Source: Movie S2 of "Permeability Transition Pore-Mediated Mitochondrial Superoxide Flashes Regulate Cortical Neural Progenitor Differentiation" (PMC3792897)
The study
The authors grow neural progenitor cells from the cerebral cortex of embryonic day 14.5 C57 mice as a monolayer, remove the growth factors FGF2 and EGF so that they differentiate into neurons, and follow mitochondrial superoxide in live cells over the days that follow.

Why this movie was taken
It is part of the basic description of superoxide signals at different stages of differentiation; no drug treatment is mentioned for it. The cells were transfected with mt-cpYFP, a sensor located in mitochondria (shown green, brighter when superoxide rises). This movie concerns cells that have grown neurites; the text links it to differentiation days 2 and 4, but the exact day is not stated. Single panel, live confocal imaging, 63x objective, room temperature. The methods give about 1.5 s per frame and 100 images per field; this file has 20 frames, and whether they are consecutive is not stated. No clock or scale bar is printed.

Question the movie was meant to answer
Does the mitochondrial superoxide signal change over the recording, and if so where in the cell, how strongly and for how long?

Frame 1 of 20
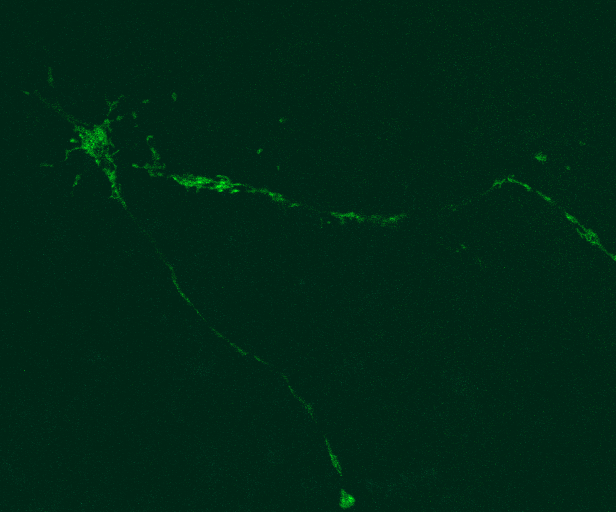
Differentiating neural progenitors have extended long neurites and stocked them with mitochondria, which supply ATP and buffer calcium far from the cell body. In those mitochondria, electrons leaking from the respiratory chain reduce oxygen to superoxide, which the matrix dismutase clears. In other cells, mt-cpYFP reports brief bursts, or "flashes", in single mitochondria, often with transient depolarisation; because the probe is also pH-sensitive, a brightening may partly reflect matrix alkalinisation. The recording asks whether such events occur here without any drug, and whether they stay within one organelle or spread.

In this frame the mitochondria look intact and apparently at rest. They crowd into a network in what is probably a cell body, with short branches around it, and a thin neurite leaves it carrying elongated mitochondria in broken single file, ending in a compact cluster that may be a growth cone or part of another cell. A second process, whose connection to this cell is unclear, holds thicker bundles separated by nearly empty stretches, as expected if mitochondria are transported and then docked locally. No single mitochondrion stands far above its neighbours. The brighter bundles probably reflect organelle density, probe expression or focus, so only change over time can reveal superoxide activity; this frame serves as the baseline.

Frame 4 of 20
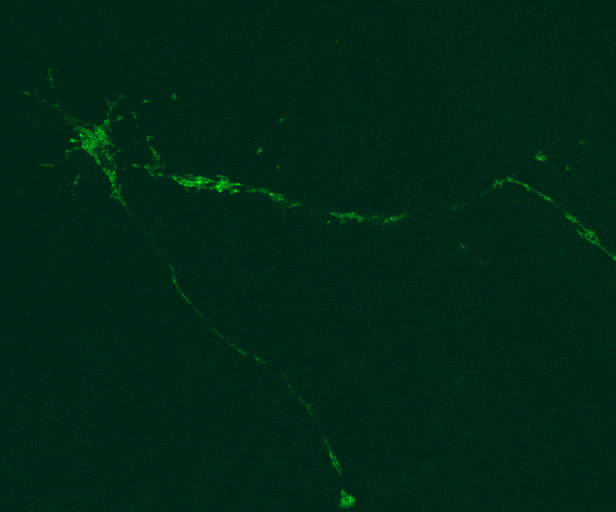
The mitochondria stay at rest: from the cell body network to the cluster at the far end of the thin neurite, no organelle brightens above its baseline and holds that rise. The small flicker of mt-cpYFP in the cell body and thick bundles does not persist or spread, so it is most likely detection noise or slight focus change rather than superoxide bursts. Leak and dismutation are probably near balance, though a steady probe signal cannot tell us the absolute superoxide level.

The mitochondria also keep their places and elongated shapes along both processes, with the sparse stretches unfilled. This fits organelles that are mostly docked, but the interval is only about 4.5 s if these frames are consecutive, and room temperature slows motor transport, so it says little about their longer-term mobility. In other cells flashes are sporadic, so a few quiet seconds are unsurprising.

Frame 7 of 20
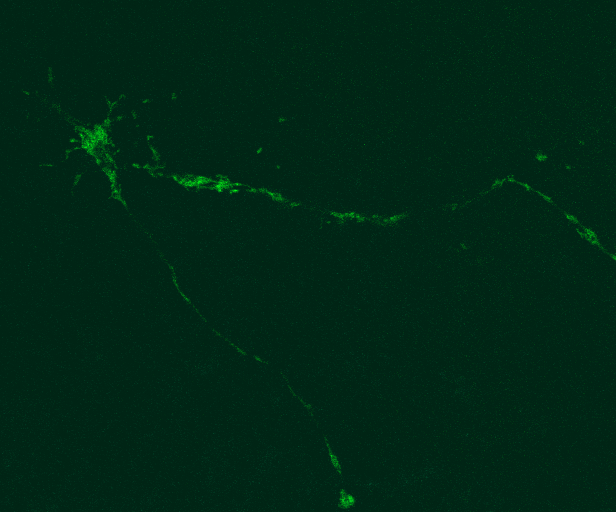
A small mitochondrion at the start of the second process, near the cell body, may be producing a weak burst. Its mt-cpYFP signal steps up by about half between frames 5 and 6 and is still raised in frame 7, while the mitochondria around it stay level. A superoxide rise or matrix alkalinisation would give this local step, but so would an organelle tilting into the focal plane. One edge of the cell body network brightens by about 15% at the same moment, so a slight focus change may contribute and confidence is low.

The other mitochondria remain quiet: the thick bundles, the thin neurite and the rest of the network vary only by flicker. They also keep their elongated shapes and positions, with no visible swelling, fragmentation or spreading rise. This argues against gross early light damage, since in other cells strong illumination can itself raise mitochondrial oxidants. Any superoxide activity so far is weak and confined to one spot.

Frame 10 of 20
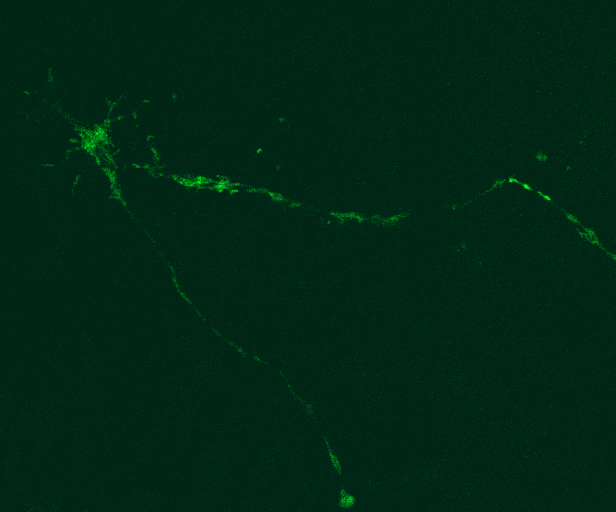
A short row of mitochondria just past the bend in the second process has started what is probably a superoxide flash, the first strong event. Their mt-cpYFP signal is at rest in frame 8, about 30% above baseline in frame 9 and nearly doubled in frame 10, so the rise takes two frames, or roughly 3 s if frames are consecutive, with most of it in the second. The mitochondria just before the bend, the thick bundle farther along and the cell body network show no such rise, which argues against a focus shift or a cell-wide oxidant rise. The weaker signal at the start of the second process stays up through frame 9 and is fading in frame 10, so it reverses too.

The bright segments rise almost together. They may share one matrix, trigger one another, or be electrically coupled: in other cells, flashes cross between touching mitochondria without mixing matrix protein (PMC3981180). In other cells, flashes accompany brief depolarisation, attributed in some studies to transient permeability-pore opening, with a burst of electron transport. Matrix alkalinisation could contribute to the signal.

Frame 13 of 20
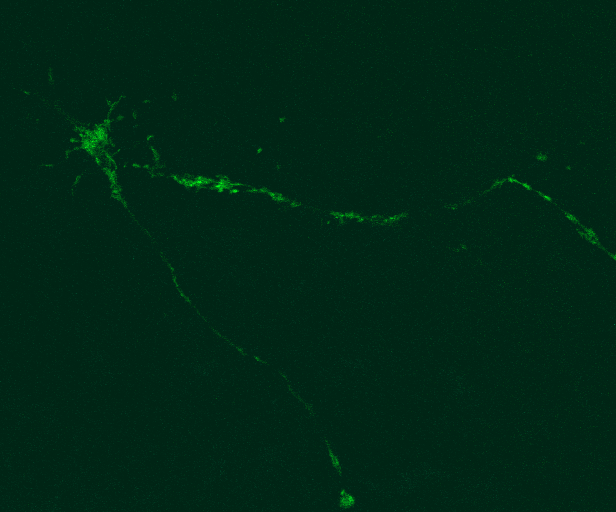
The superoxide flash is already subsiding, so the burst beyond the bend is at least partly reversible. The row peaks in frame 10 at almost twice its baseline mt-cpYFP signal, has lost about a quarter of that rise by frame 11 and more than half by frame 12, and is about 30% above rest in frame 13. It stays above half its peak rise for only about 4 s if frames are consecutive. Because matrix dismutase removes superoxide very quickly, the decline probably follows falling production and the probe's own recovery; a relaxing matrix pH would look the same. If a permeability pore opened, its closure could end the burst, but no potential dye tests that here.

The segments dim roughly together and keep their shapes and places, while the mitochondria before the bend, the thick bundles and the cell body network show no rise. The burst therefore stays local instead of propagating along the process. The bundle farther along this process and the cluster at the end of the thin neurite are slowly dimming, which fits bleaching or focus drift rather than loss of superoxide.

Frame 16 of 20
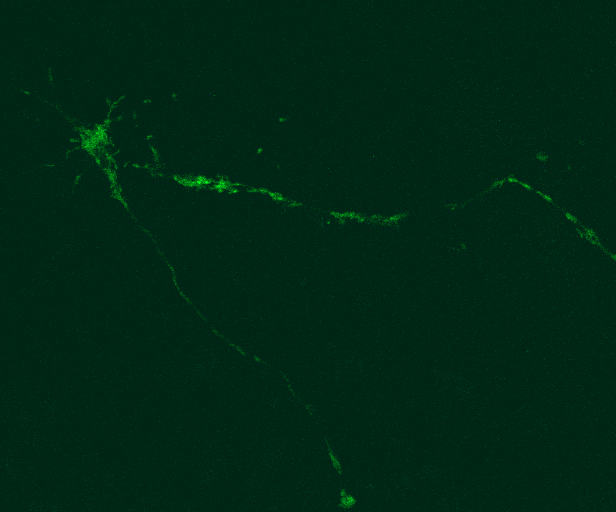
The flashing mitochondria beyond the bend come close to rest: their mt-cpYFP signal eases from about 30% to about 15% above the level before the flash. This late fall is hard to read, because mitochondria on both sides of the row dim by about a tenth over the same frames, as bleaching or focus drift would cause. Set against those neighbours the row stays roughly level, so recovery may have paused short of complete. The segments keep their shape and place, with no visible swelling or fragmentation.

A small patch in the thick bundle nearest the cell body brightens by roughly half in frame 16, while the rest of that bundle hardly changes. It could be the start of a second, weaker flash, but it is small and only a little above flicker, so this is uncertain. The burst beyond the bend has not visibly recruited its neighbours. Signal appears more continuous along the thin neurite near the cell body while the far end of that neurite dims, which fits a tilting focal plane better than organelles arriving or superoxide rising.

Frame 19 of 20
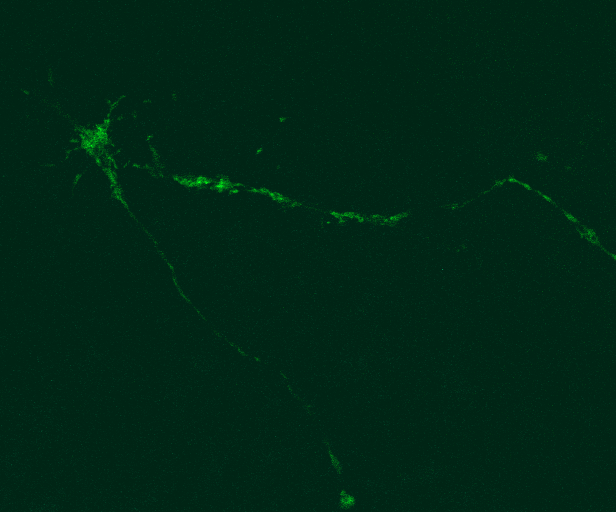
The mitochondria beyond the bend reach the mt-cpYFP level they had before the flash by about frames 17 to 18, with no rebound and no second burst. Because their neighbours on either side have lost about 30% of their signal since the start, the row still stands some 40% brighter relative to them than before the flash. Either a little matrix change persists, or the row has dimmed less because it lies at a different depth; the probe alone cannot say. The row keeps its shape, although the movie cannot show whether its membrane potential and ATP production are normal.

The possible weak event in the bundle nearest the cell body fades over frames 17 to 18 and does not spread. The far end of the thin neurite and the mitochondria before the bend dim further, while the middle bundles of the second process brighten slightly. Opposite trends in different places fit a slow focus tilt with some bleaching, not a wave of superoxide. A few quiet seconds cannot tell us whether the row is refractory or flashes are simply rare.

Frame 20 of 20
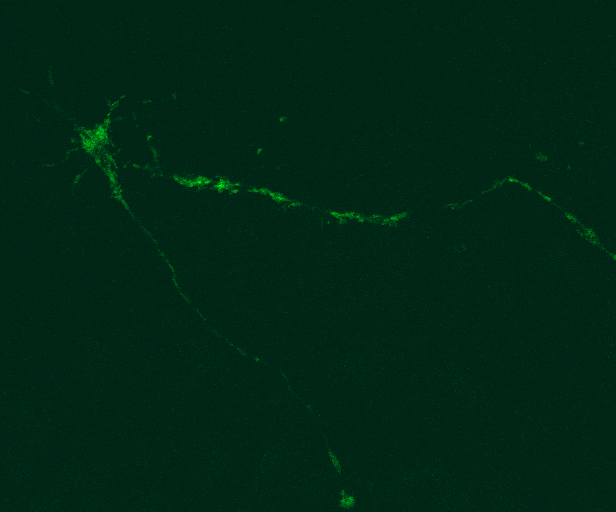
The mitochondria end the recording without another burst: the row beyond the bend keeps its shape, and no mt-cpYFP flash appears in the neighbouring mitochondria, bundles or cell body network. Between frames 19 and 20 the row loses about a tenth of its signal and the mitochondria on both sides of it about a fifth. A drop shared along the process points to focus drift, not to superoxide falling together in separate organelles.

The movie therefore shows one strong event in a differentiating cell without a reported drug: a local near-doubling over two frames and a slower fall, some 10 s in all if frames are consecutive. Weaker local rises are possible but not secure. Confinement to one row suggests that the trigger and matrix change were local, within connected or electrically coupled mitochondria. Superoxide remains the intended reading, but without a pH control or potential dye, matrix alkalinisation and pore opening stay untested. One strong event cannot give a flash rate or show a role in differentiation.

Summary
Differentiating neural progenitors place mitochondria along their neurites, where respiration supplies ATP and leaks some electrons to oxygen, making superoxide that matrix dismutase removes. For the first eight frames (about 10 s if frames are consecutive at 1.5 s) most mitochondria are steady; one small mitochondrion near the start of the second process rises by about half in frame 6 and fades by frame 11, a possible weak event. A short row just past the bend in that process then probably produces a superoxide flash. Its mt-cpYFP signal is 1.3 times baseline in frame 9, peaks at 1.9 times in frame 10 (about 13.5 s), is already falling in frame 11, and regains its earlier level by about frames 17 to 18 (about 24 to 26 s). Much of the late fall parallels dimming of the neighbouring mitochondria, so full recovery is not certain. The row keeps its shape and does not recruit its neighbours. The burst is local and largely reversible; its trigger is unknown.

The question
Yes: the mt-cpYFP signal changes strongly once, in one short row of mitochondria beyond the bend of the second process. The row as a whole gains about 90%, a slight underestimate because the brightest spots saturate. It stays above half its peak rise for about 2.5 frames (roughly 4 s), and takes about eight frames (12 s) from first rise to its earlier level. Two much weaker local rises, in frame 6 near the start of the second process and in frame 16 in the thick bundle nearest the cell body, may be small flashes or focus changes. The rest of the cell shows no rise like the flash, only slow drift: distal parts dim by 35 to 45% and middle bundles brighten by 10 to 20%. Without a pH control, the movie cannot prove that superoxide alone caused the flash.

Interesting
1. Several segments flashed almost together while mitochondria just before the bend stayed quiet. They may share a matrix, trigger one another, or be electrically coupled; in other cells flashes spread between touching mitochondria without matrix protein exchange (PMC3981180). I am confident of the local synchrony, not its cause. Faster imaging with a potential dye, with photoactivatable matrix GFP in the same row, would separate these.

2. The row looks recovered against its own past, but remains about 40% brighter relative to neighbours on both sides, which dimmed. A lasting matrix change or a different depth could explain this; my confidence in a biological cause is low. Z-stacks with an insensitive matrix marker would test it.

3. Mitochondria formed bundles separated by sparse stretches and barely moved. This suggests local docking, perhaps at sites of energy demand. I am confident they stayed put, but room temperature and the short recording limit the inference. Imaging for several minutes at 37 °C, with syntaphilin knockdown, would test it.

